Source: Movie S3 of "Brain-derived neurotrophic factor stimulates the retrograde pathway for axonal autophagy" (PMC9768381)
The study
The authors use live-cell imaging of cultured primary mouse neurons to ask how the neurotrophin BDNF affects autophagy in axons, and whether autophagosomes carry BDNF along the axon.

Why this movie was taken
It is the short-term incubation experiment. A primary cortical neuron from a GFP-LC3 transgenic mouse (8 days in vitro) was incubated for about 2.5-3.5 h with BDNF linked to quantum dots (Qdots-605). GFP-LC3 puncta report autophagosomes; Qdot puncta report BDNF. The same stretch of one axon is shown in two greyscale panels: GFP-LC3 on top, BDNF-Qdots below, separated by a yellow line. The white outline in the lower panel is a drawn trace of the axon. Retrograde (towards the soma) is to the right. Spinning disk confocal, one frame every 2 s for 5 min, played at 30x real time. Scale bar 3 µm.

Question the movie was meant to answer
How do GFP-LC3 puncta and BDNF-Qdot puncta each behave in the axon, and do the two signals overlap and move together or not?

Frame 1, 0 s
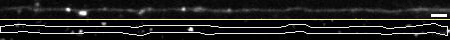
This axon is a long supply line in which two kinds of membrane cargo may or may not share a route. Cytosolic LC3 is lipidated onto forming autophagosomes, so GFP-LC3 shows the organelles as puncta over a dim soluble pool that fills the shaft. In other work on neurons, autophagosomes form mainly in the distal axon, then travel on dynein toward the soma, fusing with late endosomes and lysosomes and acidifying on the way. BDNF binds TrkB and is internalised into signalling endosomes, which also use dynein. The experiment asks whether, after a few hours, BDNF is inside autophagosomes or still in separate carriers; co-movement would be stronger evidence than overlap in one frame.

At the start, this roughly 85 µm stretch holds only a few distinct LC3 puncta, clustered in its distal half, with the rest of the shaft mostly diffuse. BDNF-Qdots are also sparse. The brightest Qdot within the axon lies between LC3 signals, over 1 µm from the nearest distinct punctum, so that BDNF is probably in an LC3-negative compartment. A dimmer Qdot lies close to the brightest, elongated LC3 structure and is a candidate for shared cargo. Qdots outside the outline are probably stuck to the substrate or on other processes. Motion cannot yet be judged.

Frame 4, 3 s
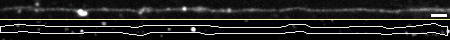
An LC3-positive autophagosome in the distal part of this axon makes a short, fast retrograde run. It covers about 2 µm in one frame, at 1 µm/s or more, then stops against the larger, nearly stationary LC3 structure ahead. That speed and direction fit dynein-driven transport. The pair stays two-lobed, so this could be docking, early fusion or crowding. No distinct Qdot travels with the autophagosome, and the dim Qdot beside the larger structure only jitters, so it remains a candidate for shared cargo.

A separate dim BDNF-Qdot runs retrogradely about 3 µm at roughly 1 µm/s, in a signalling endosome or perhaps an amphisome. A faint LC3 punctum moves away from the neighbouring LC3 cluster with it and stays within about 0.4 µm at every step. A shared, weakly LC3-labelled carrier is therefore possible, though three positions cannot prove it. The brightest Qdot creeps about 0.5 µm toward the soma while the LC3 punctum behind it stays put, supporting separate compartments.

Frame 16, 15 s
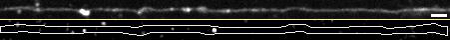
The brightest BDNF-Qdot, after its slow start, advances about 4 µm toward the soma in alternating runs and pauses, with its fastest steps near 0.7 µm/s. This is probably a signalling endosome driven by dynein that intermittently stalls. The distinct LC3 punctum behind it stays put for most of the interval, then shifts only about 0.6 µm. The Qdot briefly overlaps the broad LC3-positive swelling ahead, then leaves it behind, so the two pass in the shaft without sharing a carrier.

The distal LC3 structure has not fused into one round body or travelled. Its dim Qdot stays attached through small shifts, weakly favouring association.

The dim Qdot farther along the shaft now makes small back-and-forth moves that a faint LC3 punctum seems to match, while the neighbouring LC3 punctum is still. This strengthens the case for a shared carrier there, though both signals are faint. BDNF therefore may not occupy a single type of compartment.

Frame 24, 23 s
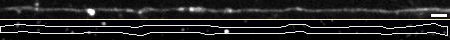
The distal LC3-positive pair becomes one compact body and starts toward the soma. It first stretches lengthwise, then shortens until its two lobes are no longer distinct, and advances about 1.2 µm, over half of that in the last step. The lobes may have fused or simply packed together below the resolution limit; either way, dynein now seems to be winning over whatever held them. The dim Qdot swings back as the structure stretches, then advances with it, so shared BDNF cargo becomes more likely, although its signal is faint at the end.

Farther along, another dim Qdot advances about 2.5 µm and then slips back slightly. A faint LC3 punctum makes a similar run and reversal beside it, now the best co-movement evidence here.

The brightest Qdot pauses, then moves about 2.3 µm toward the soma, reaching a nearly stationary LC3 punctum. They now overlap, but only the Qdot has travelled, so this could be passing or docking.

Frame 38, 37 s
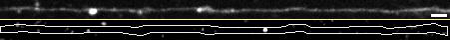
The brightest BDNF-Qdot and its LC3 neighbour part company, which favours passing over docking. The LC3 punctum shifts about 1.4 µm toward the soma, then drifts back, while the Qdot pauses, accelerates past it and covers about 7 µm overall, peaking near 1.3 µm/s. This is probably dynein carrying an LC3-negative signalling endosome.

The dim Qdot farther along behaves differently: it and its faint LC3 punctum drift slightly backward, then run retrogradely together for almost 4 µm until the LC3 signal merges with the next autophagosome. That body looks brighter, so the two may be docking or fusing, or merely overlapping. The Qdot ends slightly ahead of its brightest point, so its final compartment is unclear.

The distal LC3 structure makes no net progress, so my earlier suggestion that dynein was winning was premature. It lengthens and compacts repeatedly, and its dim Qdot follows each swing near the distal end, strengthening association; opposing motors or a tether could explain this.

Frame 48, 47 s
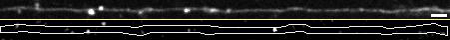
The autophagosome that met the LC3-positive swelling pulls away again and travels distally, so it had not fused with the swelling. It covers about 2.5 µm away from the soma, fastest at roughly 0.4 µm/s, then slows, while the swelling stays behind. The faint LC3 punctum that merged with this autophagosome at 37 s does not reappear on its own, and its dim BDNF-Qdot now reverses and follows the autophagosome's path and timing, lagging by about 0.5 µm or less. A match in both directions makes docking or a shared carrier the likeliest explanation. Kinesin is probably prevailing for now.

The distal LC3 body also separates. It lengthens, then a smaller autophagosome emerges on the somal side and stops about 1.8 µm ahead, so its lobes had probably packed together without fusing. The dim Qdot stays with the larger, nearly stationary body, associating BDNF with that one only.

The brightest Qdot steps about 1.4 µm toward the soma, then pauses with no distinct LC3 punctum, still consistent with a separate signalling endosome.

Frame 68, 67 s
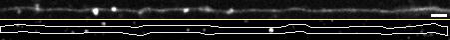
The smaller distal autophagosome breaks away from its larger partner, moving about 2.4 µm toward the soma in two bursts of roughly 1.3 µm each (at least 0.4 µm/s), with stalls between them. Dynein is probably engaging intermittently. The larger body follows by only about 0.8 µm. Its dim BDNF-Qdot tracks it at first but then slips the other way, ending almost 2 µm behind, so my earlier assignment of BDNF to that body now looks doubtful.

The mid-axon pair gives the opposite result: autophagosome and dim Qdot shift about 0.6 µm somaward and return together, keeping a nearly constant offset, which strengthens a shared carrier.

The brightest Qdot advances about 1 µm, then reverses by about 1.7 µm with no distinct LC3 punctum, so LC3-negative BDNF carriers also travel bidirectionally, probably through kinesin.

The LC3 swelling dims while the next LC3 punctum somaward becomes two-lobed and brighter, perhaps because an autophagosome moved between them.

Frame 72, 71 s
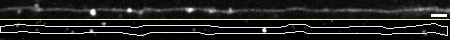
The small distal autophagosome has moved from stalling to a sustained retrograde run, covering about 2.9 µm in 4 s and speeding up slightly from roughly 0.65 to 0.8 µm/s, probably because dynein is now engaged without interruption. No Qdot travels with it, so it carries no detectable BDNF.

The larger body it left drifts about 0.5 µm distally while the dim BDNF-Qdot behind it moves about 0.9 µm somaward, so the two nearly overlap again. Their opposite movements suggest a loose tether or chance meeting rather than one rigid carrier; my doubt about shared cargo stands, but separation is not proven either.

The mid-axon autophagosome and its dim Qdot barely slip back, then both advance, by about 0.8 and 1.4 µm. Matching reversals still favour association, although the Qdot now leads by a wider gap.

The brightest Qdot extends its reversal by another 1.2 µm without a distinct LC3 punctum, so this LC3-negative carrier is making sustained anterograde movement, probably on kinesin.

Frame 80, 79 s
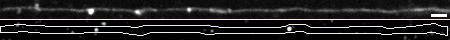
The dim BDNF carrier in mid-axon now parts from the bright autophagosome it had moved with. The autophagosome holds still, while its dim Qdot leaves in an accelerating retrograde run of about 3.4 µm. A faint LC3 shoulder grows on the autophagosome's somal side and at 77 s stands clear as a separate punctum within about 0.2 µm of the Qdot; at the end the Qdot lies over the edge of the elongated LC3 structure ahead. BDNF was therefore probably not enclosed in the bright autophagosome itself. A small, weakly LC3-labelled BDNF carrier may have docked with it and now detached, although a second dim Qdot close by makes the last step harder to assign.

The brightest Qdot reverses again and runs about 4.7 µm somaward, so its anterograde phase was only an excursion. A faint LC3 punctum leaves the mid-axon cluster, catches up at roughly 2 µm/s and overlaps the Qdot just before the Qdot's fastest step (about 1.1 µm/s). This could be a meeting or simple passing; the LC3 signal then becomes too diffuse to show co-movement.

The small distal autophagosome advances another 1.6 µm, then stalls beside the weak LC3 swelling, perhaps docking or obstructed. The larger body behind it only jitters while its dim Qdot passes about 1 µm ahead, further supporting separate cargo.

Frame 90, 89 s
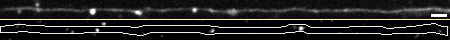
The bright mid-axon autophagosomes now move independently of nearby BDNF, while a small LC3 punctum stays with it. The elongated LC3 structure sits still, then within the last few seconds compacts and shifts about 2 µm somaward to meet the punctum ahead, perhaps docking or fusing. It leaves behind a small, distinct LC3 punctum lying directly over the parked dim Qdot, so that BDNF may be in a weakly LC3-labelled carrier. A second dim Qdot jitters, then closes about 1.3 µm to join the first. The autophagosome behind slips distally, advances about 2.4 µm, then partly slips back, matching neither Qdot.

The brightest Qdot travels about 2.3 µm somaward in two steps separated by a near-pause, ending with a small reversal. A faint LC3 punctum overlaps it briefly at the start, then pulls several micrometres ahead, so their earlier meeting was probably passing.

The small distal autophagosome stays stalled. The larger body and its dim Qdot first move oppositely, then swing distally and return together by roughly 0.7 µm. This partial match revives loose tethering or shared local forces, but does not establish shared cargo.

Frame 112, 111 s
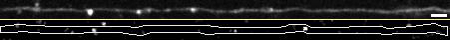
Two retrograde carriers leave the mid-axon cluster, one without BDNF and one apparently with it. The LC3 swelling jitters, lengthens and releases an autophagosome that runs toward the soma at about 1 µm/s, as expected when dynein engages. No Qdot accompanies it. The docking or fusion I suggested at 89 s was therefore incomplete or only crowding.

The dim Qdot stays parked over its small LC3 punctum for most of this time, then jumps about 4 µm somaward in one step. The LC3 punctum disappears from the starting point in the same step, and an LC3 spot lies where the Qdot lands. They probably travel as one weakly LC3-labelled carrier, although LC3 was already near the landing site. The bright autophagosome behind advances about 1.7 µm, dims, then returns, matching neither, so any bond between it and this Qdot has gone.

The brightest Qdot creeps only about 0.8 µm, and another faint LC3 punctum runs rapidly somaward far ahead, without BDNF.

Distally, the larger body and its Qdot swing together, then hold a roughly constant gap below 1 µm, supporting a loose tether rather than enclosed cargo. The smaller body remains stalled.

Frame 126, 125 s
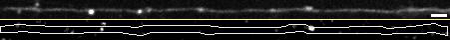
Two streams of retrograde cargo converge on the brightest BDNF-Qdot. The autophagosome that left the mid-axon swelling runs at roughly 1 µm/s, then slows as it arrives. The Qdot has meanwhile drifted slightly distally, but reverses as the autophagosome draws level, and both move about 1.4 µm somaward with the Qdot just ahead.

The dim mid-axon Qdot and its small LC3 punctum follow, covering over 12 µm together in bursts and stalls at up to about 1.9 µm/s. The Qdot stays level with the LC3 or up to 0.75 µm ahead, a lead that capturing the two channels one after the other could produce on a fast carrier. Such matching over several steps makes a shared, weakly LC3-labelled carrier likely, perhaps an amphisome. At 123 s both signals show two spots as it reaches the brightest Qdot and its autophagosome, then the spots close up. Docking is possible, but a few seconds cannot exclude crowding.

A second dim Qdot advances about 7 µm late in this interval, ending near another faint LC3 punctum. The brighter autophagosome behind advances about 2 µm without a Qdot.

The large distal body drifts distally while its Qdot moves about 1.8 µm somaward, widening their gap to over 2 µm before the body jumps back, so the loose tether I favoured at 111 s looks unlikely.

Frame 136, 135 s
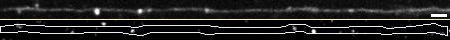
The BDNF carriers that met here separate again. The brightest Qdot and its LC3 company advance together by about 1.5 µm. A dimmer Qdot then appears ahead and runs somaward with a distinct LC3 punctum at about 1.4 µm/s, the two staying within roughly 0.8 µm, while the brighter Qdot slips about 1 µm distally beside only a dim, broad LC3 swelling. A dim Qdot with LC3 joined this group at 123 s, so the simplest reading is that the same carrier, perhaps an amphisome, has met the bright endosome and gone on under dynein. Division of the bright endosome's BDNF between two carriers is possible but less economical, and two frames of matched running cannot exclude a close neighbour.

Mid-axon, the second dim Qdot advances about 3.5 µm and parks, while the faint LC3 punctum behind it covers about 3 µm and slows about 1 µm short, so their link is looser. The bright autophagosome shifts about 1 µm without BDNF.

Distally, the dim Qdot accelerates toward the soma, covering almost 6 µm, while the large LC3 body creeps only about 1 µm. Their gap reaches nearly 7 µm, confirming separate carriers. The Qdot is now approaching the smaller autophagosome, which briefly swings distally and returns.

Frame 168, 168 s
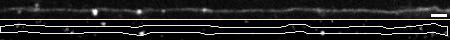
The dim BDNF-Qdot that left with LC3 keeps its partner, now the strongest case for a shared carrier. The Qdot runs at about 2, then 1.5 µm/s, slowing to a stall near the proximal end. An LC3 punctum stays within about 0.9 µm of it at each step over some 12 µm, until the brighter shaft there hides further matching. Dynein is probably hauling one weakly LC3-labelled carrier, perhaps an amphisome.

The distal BDNF-Qdot catches the smaller autophagosome, but these two do not behave as one. The Qdot arrives alongside, slips back about 1 µm, then returns and ends roughly 0.5 µm ahead, while the autophagosome moves less than about 0.3 µm. Repeated contact could lead to docking, though crowding at this stalled body also fits. A faint LC3 punctum leaves the adjoining swelling and advances about 2.7 µm without BDNF.

The brightest Qdot reverses by about 2 µm, then resumes somaward steps. A weak LC3 swelling follows both movements roughly 0.5 µm away, so my calling it LC3-negative is less secure.

The mid-axon autophagosome advances briefly, drifts back, splits into two lobes and partly recompacts, without matching Qdot movement. The large distal body stays nearly still.

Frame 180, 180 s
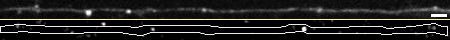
The distal BDNF-Qdot and the smaller autophagosome separate in opposite directions, so the repeated contact at 168 s did not become stable docking. After about 4 s side by side, the Qdot runs roughly 3 µm somaward, peaking near 1 µm/s, then stalls and slips back about 1 µm. The autophagosome moves about 2 µm distally in uneven steps, leaving a gap of over 4 µm. The larger distal body also shifts about 1.2 µm distally. The mid-axon autophagosome stays put, so this is transport rather than axon drift, probably kinesin prevailing on some carriers.

The brightest Qdot advances slightly, then reverses for about 3.7 µm, fastest at the end (about 0.6 µm/s). The weak LC3 swelling that had shadowed it for about half a minute stays behind, so that association was at most temporary and this BDNF is now probably in a separate endosome.

A faint LC3 punctum ahead of the smaller autophagosome advances about 1.3 µm without BDNF, then fades. Another appears near the distal Qdot only at the end, too late to show co-movement.

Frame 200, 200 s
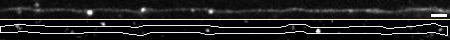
The distal BDNF-Qdot now makes a long retrograde journey of about 10 µm, probably on dynein, and meets two LC3 carriers on the way. It starts first, with one step at about 1.6 µm/s, while the faint LC3 punctum beside it stays behind. That punctum then runs somaward at up to about 1.5 µm/s and overlaps the Qdot, so it caught up rather than sharing a carrier throughout.

As they approach, the mid-axon autophagosome shifts distally by about 1.3 µm, then reverses. It and the Qdot next advance together by about 2.2 µm over some 8 s, staying within roughly 0.6 µm, while the faint LC3 punctum remains behind. Docking is possible, but four matched steps in a crowded stretch cannot show that BDNF is inside.

The brightest Qdot sits still for about 13 s, then moves 2.8 µm somaward. The LC3 swelling ahead had already left, supporting separate carriers.

The smaller distal autophagosome regains about 2.8 µm with one reversal and no Qdot; the larger makes only a brief forward excursion.

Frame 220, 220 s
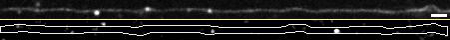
BDNF and LC3 again slip past each other here, which weakens the docking I suggested mid-axon at 200 s. That autophagosome and its Qdot first make small matching jitters, but the Qdot then moves from about 0.6 µm behind to 0.6 µm ahead while the autophagosome makes little net movement. They are probably neighbours or loosely tethered, since BDNF enclosed in the organelle should hold its position.

The brightest Qdot drifts distally by about 1 µm, pauses, then runs about 4.4 µm somaward, accelerating to roughly 1.2 µm/s. No distinct LC3 punctum runs with it, consistent with a separate signalling endosome on which dynein regains control.

Both distal autophagosomes advance without a Qdot: the larger by about 1.3 µm, its steadiest progress in some time, and the smaller by about 0.8 µm. A faint LC3 punctum mid-axon slips distally instead, so this is not axon drift.

The dim proximal Qdot leaves toward the soma; faint LC3 overlaps its starting position, but the bright shaft there makes shared transport uncertain.

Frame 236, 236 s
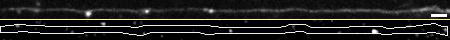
BDNF decisively leaves the mid-axon autophagosome. The dim Qdot holds its place beside it for about 6 s, jumps roughly 2.6 µm somaward in one step at about 1.3 µm/s, then slows and stops nearly 4 µm ahead. The autophagosome barely moves, and no distinct LC3 punctum goes with the Qdot. Any link between them was therefore temporary, and this BDNF is probably in a separate endosome that dynein engaged.

The brightest Qdot sustains its retrograde run, covering about 7 µm with near-pauses and steps peaking around 1 µm/s, again without a distinct LC3 punctum.

Autophagosomes follow their own schedule. The larger distal body, whose steady advance I noted at 220 s, backs up distally by about 1.6 µm in jerky steps, while the smaller one slips back about 0.9 µm and then recovers. A faint LC3 punctum runs about 3 µm somaward without a lasting Qdot and reaches the stationary mid-axon autophagosome, where docking and crowding cannot yet be distinguished.

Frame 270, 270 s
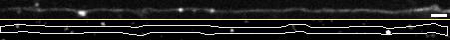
The smaller distal autophagosome settles into net retrograde travel, covering about 6 µm toward the soma in uneven bursts that average 0.2 µm/s. No Qdot goes with it, so it advances without detectable BDNF, probably on dynein with frequent stalls. The larger body, once its close neighbour, advances about 0.8 µm, then reverses by about 2 µm and stretches lengthwise as it retreats. They end roughly 18 µm apart. The stretching could mean that opposing motors are pulling on the larger body, or that its unresolved lobes are separating slightly.

The brightest BDNF-Qdot creeps almost 2 µm, leaps about 4 µm somaward at 1 µm/s, then falls back about 3 µm. No distinct LC3 punctum follows either direction, again fitting a separate signalling endosome that switches between dynein and probably kinesin.

The mid-axon autophagosome and the Qdot that left it both stay parked nearly 4 µm apart, confirming their separation. The faint LC3 punctum that reached this autophagosome is no longer beside it within a few seconds, and a similar one hovers about 3-4 µm distal. It therefore probably slipped back, so its contact was passing rather than fusion, although dimming and a new arrival cannot be excluded.

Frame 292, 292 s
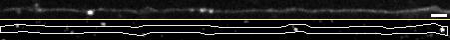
Both clear BDNF carriers now make long retrograde runs while the autophagosomes follow a slower schedule. The Qdot that left the mid-axon autophagosome stays parked for about 11 s, slips slightly distally, then covers about 12 µm somaward in some 10 s, starting at roughly 2 µm/s and slowing below 1 µm/s, with no distinct LC3 punctum beside it. The autophagosome never moves from its place, so this BDNF is probably in a signalling endosome on which dynein has engaged.

The brightest Qdot leaps about 4.5 µm at 1.1 µm/s, slows, pauses with a small reversal, then reaches the proximal end of this stretch, about 10 µm in all. The brighter GFP-LC3 in the shaft there could hide a weak LC3 partner.

The smaller distal autophagosome accelerates from about 0.1 to 0.4 µm/s, overlaps a faint LC3 punctum, then leaves it behind, so they passed rather than fused. It ends under 2 µm from the mid-axon autophagosome. The larger body recompacts and advances about 1.6 µm, mostly early. Neither carries detectable BDNF.

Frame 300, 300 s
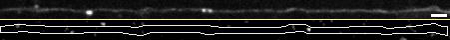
The brightest BDNF carrier probably completes its trip through this stretch. It edges about 0.3 µm somaward to the proximal limit, then disappears in the next frame; exit toward the soma is likelier than Qdot blinking, given its course. The other clear BDNF-Qdot stays parked for about 3 s, advances about 2.5 µm in two steps near 0.6 µm/s, then stops. No distinct LC3 punctum joins it, consistent with dynein intermittently driving a separate signalling endosome.

The smaller distal autophagosome does the opposite: it backs up almost 2 µm, overlapping a faint LC3 punctum, then returns to within about 1.2 µm of the stationary mid-axon autophagosome. Kinesin probably prevailed briefly. The larger body only jitters.

Over these 5 minutes, the bright autophagosomes and the two brightest BDNF-Qdots met but shared no lasting journey, so most visible BDNF probably travels in separate endosomes. The exception is a dim Qdot that ran with a small LC3 punctum for tens of micrometres between about 107 and 145 s, probably a weakly LC3-labelled carrier such as an amphisome.

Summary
This axon carries LC3-marked autophagosomes and internalised BDNF on the same track, mostly as separate cargoes, with at least one likely shared carrier. Both travel mainly toward the soma, consistent with dynein, with stalls and reversals that suggest opposing kinesin or tethering.

The brightest BDNF-Qdot ran about 16 µm somaward by 47 s, reversed by about 3 µm at 61-71 s, met LC3 carriers at about 119-135 s, was shadowed by a weak LC3 swelling until about 169 s, then travelled on without LC3 and probably left the stretch by 300 s. A distal LC3 body resolved into two autophagosomes by 47 s. The smaller moved roughly 20 µm somaward by 300 s, stalling from about 79 to 180 s; the larger made almost no net progress. A second clear Qdot passed the stalled smaller autophagosome at 168-180 s, travelled beside the mid-axon autophagosome around 200 s, left it at 220-236 s and ran about 12 µm at 281-291 s. A dim Qdot ran with a small LC3 punctum at 107-123 s, met the brightest Qdot, and one like it continued with LC3 at 133-145 s. Motor identity is inferred from direction and speed.

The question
The movie answers the question largely: the bright autophagosomes and the two brightest Qdots use separate carriers, but sharing is not absent. Bright LC3 puncta were mostly slow or stalled with occasional retrograde runs; BDNF-Qdots made longer, faster runs, up to about 2 µm/s. The clearest evidence for separation is the Qdot beside the mid-axon autophagosome at 200 s, which is about 18 µm ahead of it at 300 s, and the brightest Qdot travelling without distinct LC3 at 220-277 s. Against this, a dim Qdot and faint LC3 punctum moved together at 0-31 s; the Qdot then matched an autophagosome in both directions at 33-69 s before parting by 79 s. The dim runs covered about 17 µm at 107-123 s and 15 µm at 133-143 s, with LC3 within about 0.9 µm at nearly every step. Sparse Qdots, faint LC3 and one axon leave the frequency of sharing unknown.

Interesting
1. The shared carriers were small and weakly LC3-labelled, unlike the bright autophagosomes. Other work describes TrkB in LC3-positive, Rab7-positive amphisomes (PMC6884526) and in retrograde autophagosomes (PMC5385568). Whether this is an amphisome is a guess, with moderate confidence in sharing. Adding Rab7 and TrkB markers, or correlative electron microscopy, could identify it.

2. Two neighbouring autophagosomes had different fates: the smaller travelled somaward while the larger stayed almost in place. They may differ in maturation, motor adaptors or tethering. The divergence is clear, its cause unknown. Imaging LC3 with LAMP1 or an acidity sensor, and labelling adaptors such as JIP1 or HAP1, could test this.

3. BDNF carriers paused beside bright autophagosomes, sometimes moved with them, then left (33-79 s, 168-180 s, 191-236 s). This could reflect transient docking or only crowding on shared microtubules; I have low to moderate confidence in docking. Comparing dwell times with simulated encounters, and faster two-colour imaging, could distinguish these. At 133-135 s a dim Qdot emerged ahead of the brightest; because one had joined at 123 s, two carriers meeting and parting is likelier than one splitting.

